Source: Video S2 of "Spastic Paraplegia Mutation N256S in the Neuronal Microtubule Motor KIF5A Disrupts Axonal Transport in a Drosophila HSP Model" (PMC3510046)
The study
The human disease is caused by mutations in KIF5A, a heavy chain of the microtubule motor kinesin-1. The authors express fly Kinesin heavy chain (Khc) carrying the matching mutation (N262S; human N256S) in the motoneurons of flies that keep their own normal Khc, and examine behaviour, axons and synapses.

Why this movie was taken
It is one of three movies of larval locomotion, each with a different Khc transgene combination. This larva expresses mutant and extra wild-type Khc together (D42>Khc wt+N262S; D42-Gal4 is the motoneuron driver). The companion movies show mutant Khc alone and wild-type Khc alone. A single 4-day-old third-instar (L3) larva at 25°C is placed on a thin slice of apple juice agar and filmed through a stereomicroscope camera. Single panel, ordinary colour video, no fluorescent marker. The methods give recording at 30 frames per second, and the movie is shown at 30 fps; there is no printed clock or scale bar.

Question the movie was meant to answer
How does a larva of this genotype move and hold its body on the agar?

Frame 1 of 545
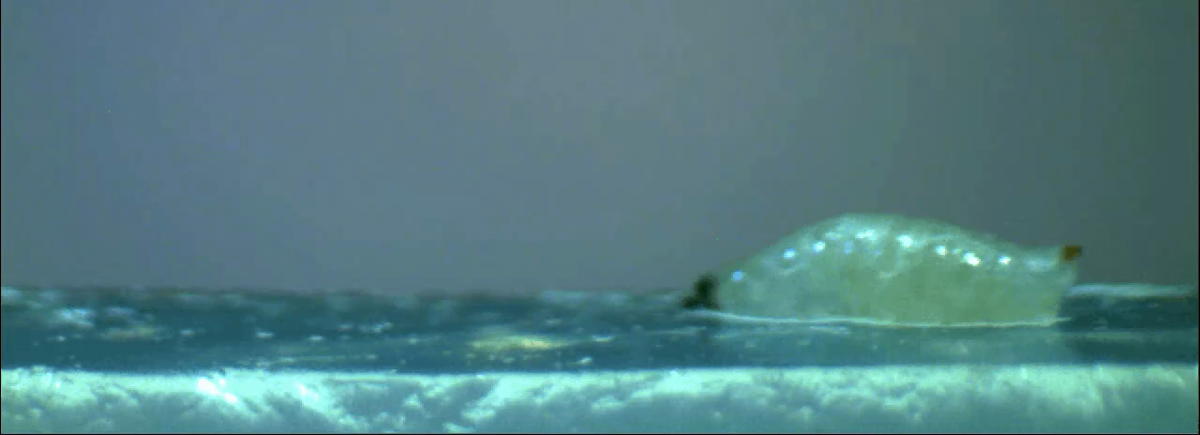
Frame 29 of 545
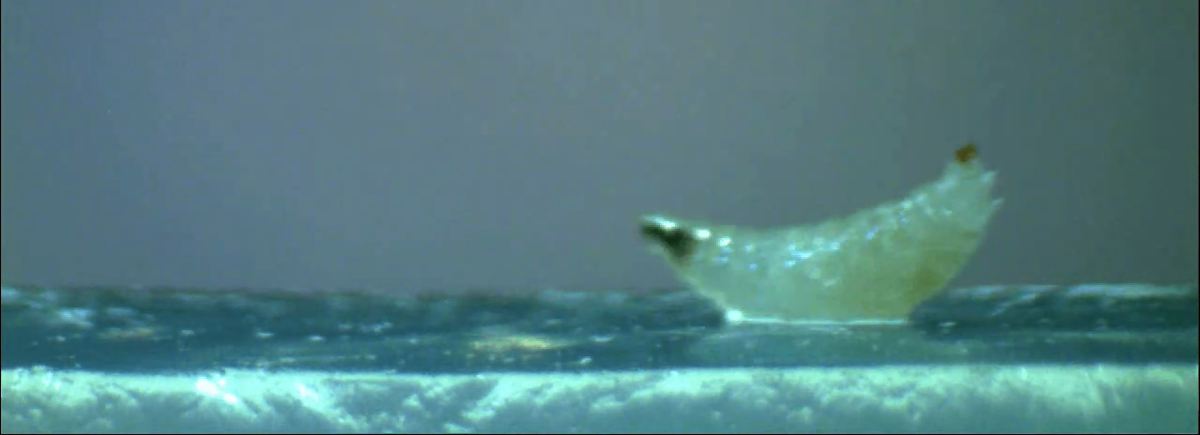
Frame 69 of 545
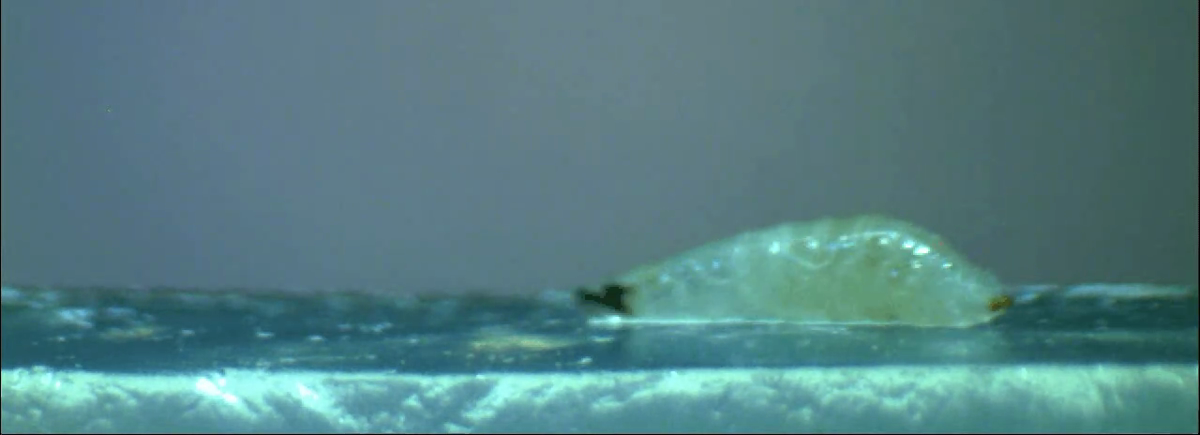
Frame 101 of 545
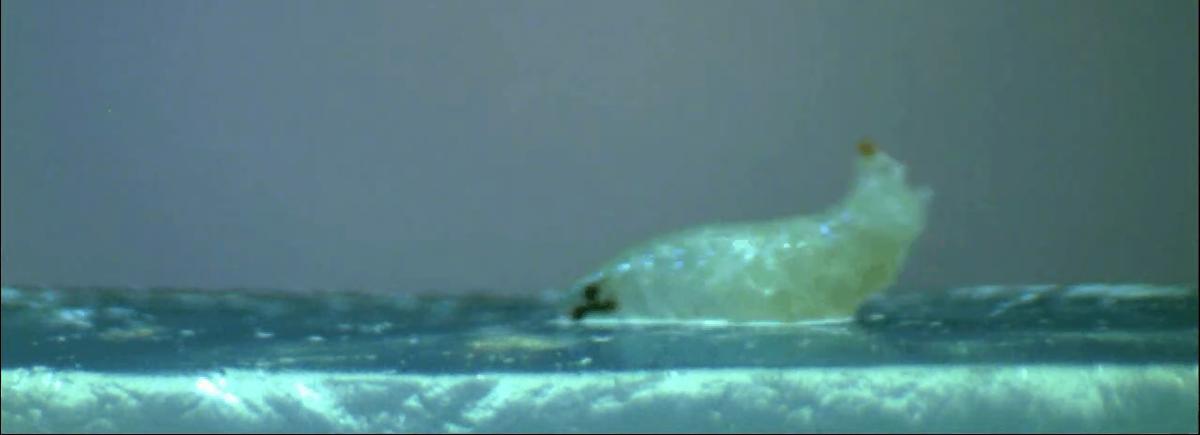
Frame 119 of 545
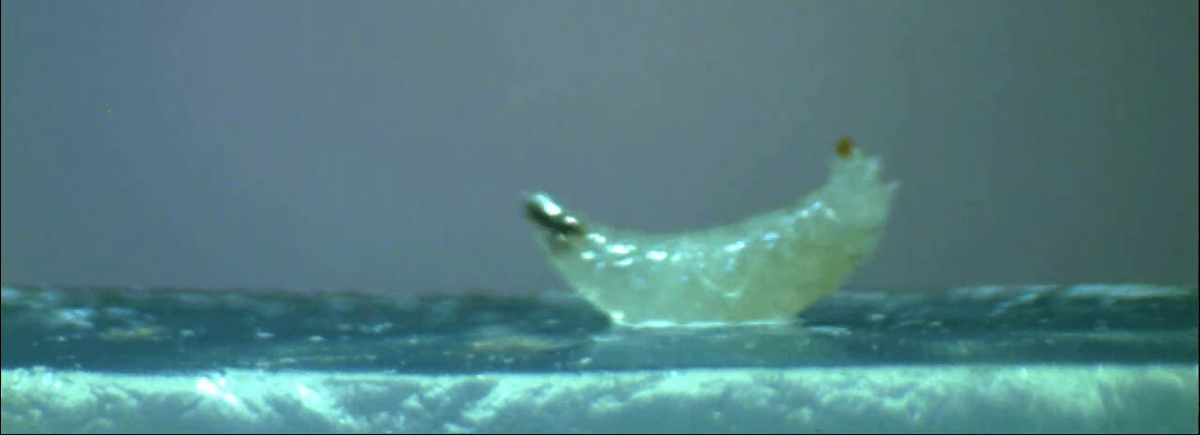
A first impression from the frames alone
The tail flip may not scale simply with severity. Seen here: vigorous crawling with large flips. From the summary: N262S alone stays in place with its tail down, and extra wild-type Khc alone barely lifts its tail. Inference: flipping may need enough dorsal contraction to expose ventral weakness, so severe impairment could abolish it. Partial rescue could then look worse by a tail-flip score while movement is better. Transgene dilution and one larva per genotype limit this.

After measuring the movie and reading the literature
Tail flips vanish once fly larvae are paralysed
In three films, one larva each, the partly impaired fly larva whips its tail up on every stride, while the nearly paralysed larva and the healthy one do not; the paper already says that tail-flipping comes before paralysis.

A fly larva crawls by a wave of contraction running from tail to head. When the motor kinesin-1 fails, the posterior end suffers first, and unequal weakness of back and belly is thought to throw the tail up at each wave. The first reader proposed that flipping does not simply grow with severity: a very weak larva might not flip at all.

What would settle this, titrated expression, a neutral second transgene, many larvae and muscle force, cannot be tested here. There is one larva per genotype.

Within that limit the description holds. The larva with mutant plus wild-type Khc swept its tail through more than a fifth of its body length in 9 of 9 strides, the wild-type-Khc larva in 0 of 8. Tail angles reached 54 and 11 degrees respectively. Net speeds were similar, 0.13 and 0.15 body length per second. The mutant-only larva made no flip in 391 decoded frames and shows no travelling wave; its spiracle wandered 21 pixels in a body of about 380. It was not wholly still: its hind body changed more than the background and shifted slightly.

The interpretation is only partly right. Lack of a hind-body wave readily explains lack of flips in that one larva. But the paper says mutant-only larvae first flip and then become paralysed from behind forwards, and that khc nulls flip, although khc-null larvae are slower still. Stage of disease therefore fits better than severity of genotype. The synaptic data are mixed: evoked amplitude is lost in the mutant and nearly normal in the co-expressing larvae, while evoked half-width and posterior junction loss are similar in both. None of these tests dorsal against ventral muscle, so the need for residual dorsal contraction is untested. The western blot does not show the co-expressing genotype, so transgene dilution is open.

The idea is in the source paper in substance, with postures in Figure 1C; only the tail measurements are added here. The nearest other work, on stathmin, scores tail angle and finds more flipping in the stronger genotype and less after rescue, which counts against a general non-monotonic rule. Khc/Klc work scores flipping as yes or no. The practical caution is modest: a score of "no flip" should separate normal crawling from paralysis.

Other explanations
1. True non-monotonic dependence on genetic dose at a fixed age (about 10%). For: the order of the three larvae. Against: three genotypes, one larva each, no titration; young N262S larvae and khc nulls flip.
2. Individual, substrate or handling difference, such as an S1 larva that was moribund or stuck, or different agar slices (about 15%). For: n = 1 each, visibly different slices. Against: Figure 1C and Figure 3A population velocities agree in direction. Figure 3A measures speed, not flips.
3. Weaker N262S expression with two UAS transgenes sharing Gal4, rather than competition by wild-type Khc. It concerns why S2 is milder, not why S1 lacks flips, so it is compatible with the best explanation. The western blot (Figure 2C) shows the two proteins expressed singly in adult heads, not the co-expression, so it does not exclude dilution.
4. Imaging artefact: rejected. Two measures, excursion and angle, give the same contrast, and repeated frames cannot create nine excursions.

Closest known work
Nearest: PMC3510046 (source, opened): same larvae and same flip-then-paralysis sequence. Left as new here: only the stride counts and tail angles for three larvae.
PMC3694009 (stathmin, opened): scores tail angle above or below 40 degrees and attributes the flip to a dorsal-ventral gradient of posterior paralysis. Worse genotype flips more (B200 76.7% of larvae, 69.6% of those robust; B200 over deficiency 89.1%, 75.6% robust) and STMN1 rescue flips less (39.6%, 9.1% robust). This monotonic trend speaks against a general non-monotonic rule, though no paralysed end is reported in the passages read.
PMC3762770 (Khc/Klc heterozygotes, opened): rhythmic tail elevation due to ventral posterior paralysis; severity and penetrance depend on alleles; scored yes or no.
PMC1207603 and PMC25754: tried, not in the open collection, so not read.

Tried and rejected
Repeated frames: limit timing, not amplitude.
Small flips in S1: none found; slow drift and small jumps only. Mid-body and front registration failed.
Lower flips and shorter cycles later in S2 (angles 51-54 falling to 43-45 degrees; intervals 89 falling to 50 frames): one larva, possibly shifting view, so no claim.
First tracking script returned nothing; rerun. Irregular tail-height peaks in S3 were replaced by strides from tail advance.

